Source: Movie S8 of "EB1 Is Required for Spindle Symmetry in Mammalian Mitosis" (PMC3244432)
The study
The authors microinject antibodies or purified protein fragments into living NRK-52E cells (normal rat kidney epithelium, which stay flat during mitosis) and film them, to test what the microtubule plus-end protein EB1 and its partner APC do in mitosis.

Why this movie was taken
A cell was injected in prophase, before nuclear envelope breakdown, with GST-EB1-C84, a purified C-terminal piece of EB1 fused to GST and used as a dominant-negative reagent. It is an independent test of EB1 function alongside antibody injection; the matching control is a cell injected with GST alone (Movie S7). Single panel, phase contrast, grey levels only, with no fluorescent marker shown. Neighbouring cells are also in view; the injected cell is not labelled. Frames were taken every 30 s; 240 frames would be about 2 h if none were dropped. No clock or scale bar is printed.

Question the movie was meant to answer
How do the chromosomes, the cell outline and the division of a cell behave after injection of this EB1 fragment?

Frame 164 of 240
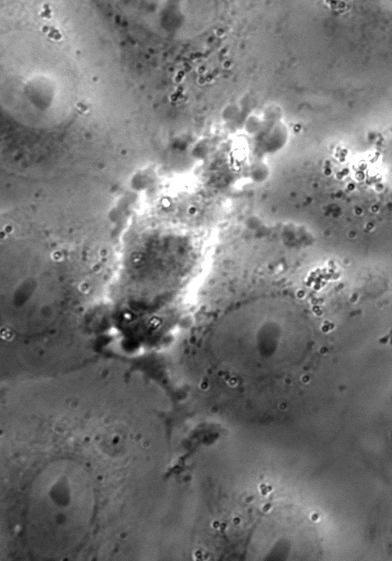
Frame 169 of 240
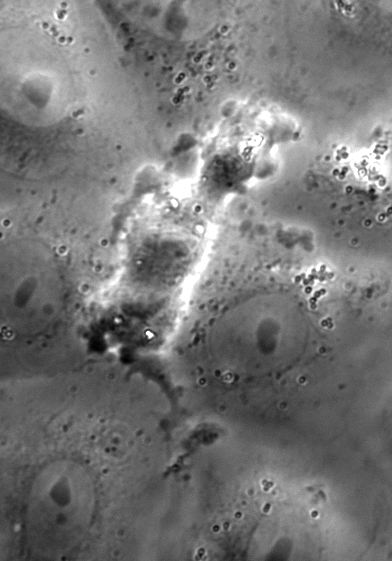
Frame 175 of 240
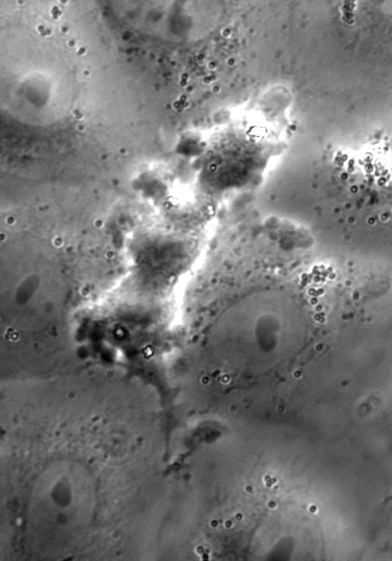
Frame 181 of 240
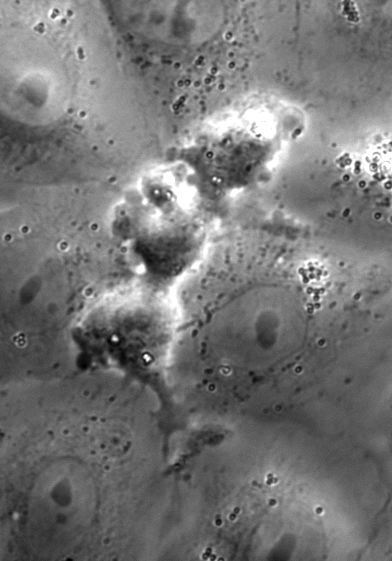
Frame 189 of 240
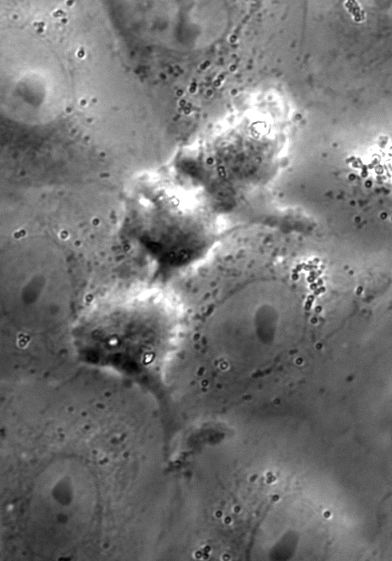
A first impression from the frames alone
A second constriction outside the chromosome gap deepens, persists and then relaxes. Seen: a waist forms beside the far lobe by about frame 169, before any clear furrow between the chromosome groups. It deepens so that the cell has three compartments at frames 178-192, and it opens out by about frame 211, leaving one continuous upper daughter. Known: furrows are normally placed by the spindle midzone and restrained elsewhere by astral microtubules. Inference: this could be a spurious RhoA zone that forms when plus-end signals are poorly focused, or a passive neck left when pressure forces cytoplasm through a weak spot. Its growth and reversal beside the true furrow is a useful comparison of a stabilised and an unstabilised constriction in one cell.

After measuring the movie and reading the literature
Dividing cell briefly pinches in two places
In the one filmed cell injected with an EB1 fragment, one end swelled and pinched off partly while the cell also divided between its chromosomes, and the extra pinch then opened out; the authors had already pointed this out as an ectopic cleavage furrow that resolves.

The tests that would settle the mechanism, RhoA, anillin and myosin imaging in several C84 and GST cells, cannot be run on this file. What follows is one event in one cell, the only C84 movie supplied.

The injected cell enters anaphase covered in blebs, crowded at the pole opposite its tail. A cluster of bright granules drifts toward that pole at about 1.4 px per frame, then jumps to about 6 px per frame at frames 160-164. Dark contents follow: median grey near the lobe base falls from 215 to 66 between frames 160 and 170, and the lobe widens from about 41 to 88 px by frame 174. A waist lies at its base. Both chromosome groups stay on the tail side, so the waist is outside the chromosome gap.

Measured between phase halos, the waist falls from 63 px at frame 140 to 38-40 px at 172-176. The true furrow, measured the same way, is still 66-74 px then and reaches 27 px by 188. The extra waist stops at about half width and opens to 90 px by frame 204. The first reader's description holds, but I cannot show deepening after about frame 176; the later three-compartment look owes much to the true furrow. There is no splice.

No second waist appears in 0 of 4 other movies that reach cytokinesis; a fifth ends in anaphase. None is a C84 cell, and 60% of GST-only cells bleb, so a link to EB1 is untested.

I favour a yielding pole that took up cytoplasm and left a neck which later relaxed. Flow, lobe growth, stall and reversal fit, and unequal polar tension is known to deform dividing cells. One measurement goes against it: at s=165, 14 of 25 px of narrowing came before the inflow. Contraction may therefore have come first, and an active ectopic furrow, the authors' reading, remains possible. Phase contrast cannot decide.

The finding is not new. The Fig 12 legend describes "an ectopic cleavage furrow, which is resolved by the time the GST-EB1-C84 injected cell reaches cytokinesis", with red arrows on stills of this movie, and the Movie S8 legend repeats it. The discussion suggests that EB1 may repress ectopic furrows or aid cortical relaxation. Left over is a timing and width record of one event.

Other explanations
1. Active ectopic furrow, about 0.33: the authors' label; their discussion suggests EB1 may repress ectopic furrows or aid cortical relaxation away from the furrow. For: early narrowing at s=165 before inflow; inward left edge; duration. Against: stalls at half width and reverses; no marker. In fly S2 cells EB1 depletion removes RhoA activity near plus ends (20/21 cells) while midzone activity stays (19/21), which does not directly predict a new polar zone.
2. Purely passive constraint by neighbour or retraction fibre, about 0.1. For: a beaded fibre meets the right side of the waist and a neighbour lies along that flank. Against: the left edge moves in with no visible neighbour holding it.
3. Artefact or overlap by another cell, under 0.02: the lobe grows from and rejoins the same cell in consecutive frames.
Whether C84 caused it is untested: one cell; 60% of GST-only cells also bleb, versus 100% with C84.

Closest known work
PMC3244432 (opened as passages): the nearest, with the same cell, waist and reversal. Left over: the width time course and the flow into the lobe.
PMC8654997 (passages): relaxing one pole of dividing MDCK cells by light gives shape oscillation, reproducing Sedzinski 2011 (cited there, not opened). Same: unequal poles deform a dividing epithelial cell. Differs: no EB1 reagent; no second waist in the passages read.
PMC6398982 (passages): EB1 depletion in S2 cells lowers plus-tip RhoA activation and raises furrow-initiation failure (15.5% versus 3.3%). Same: EB1 and contractility. Differs: missing, not extra, furrows.
PMC8065111 (passages): astral microtubules lower polar actin; DIAPH1 loss increases blebbing. Same: polar cortex and blebs. Differs: no EB1 injection.
PMC7401816 (abstract only): dynein removes polar myosin II in C. elegans.

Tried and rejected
Rejected: halo widths at s=165 for frames about 180-194, and s=150 for 178-186 (peaks jump); s=180 and s=200 widths with values of 10-30 (method failures); granule tracking after frame 172. The first lobe-grey measure could have been biased by the bright granule cluster crossing it, so it was repeated with medians in three places: s=180-190 and 195-205 darken by 170, s=210-220 only by 176. My earlier statement that filling and waist formation are simultaneous was too strong and is withdrawn for s=165. Splice: none. Chromosomes in the lobe: both compact masses stay on the tail side. Similar waist in S2 or S5: not found.

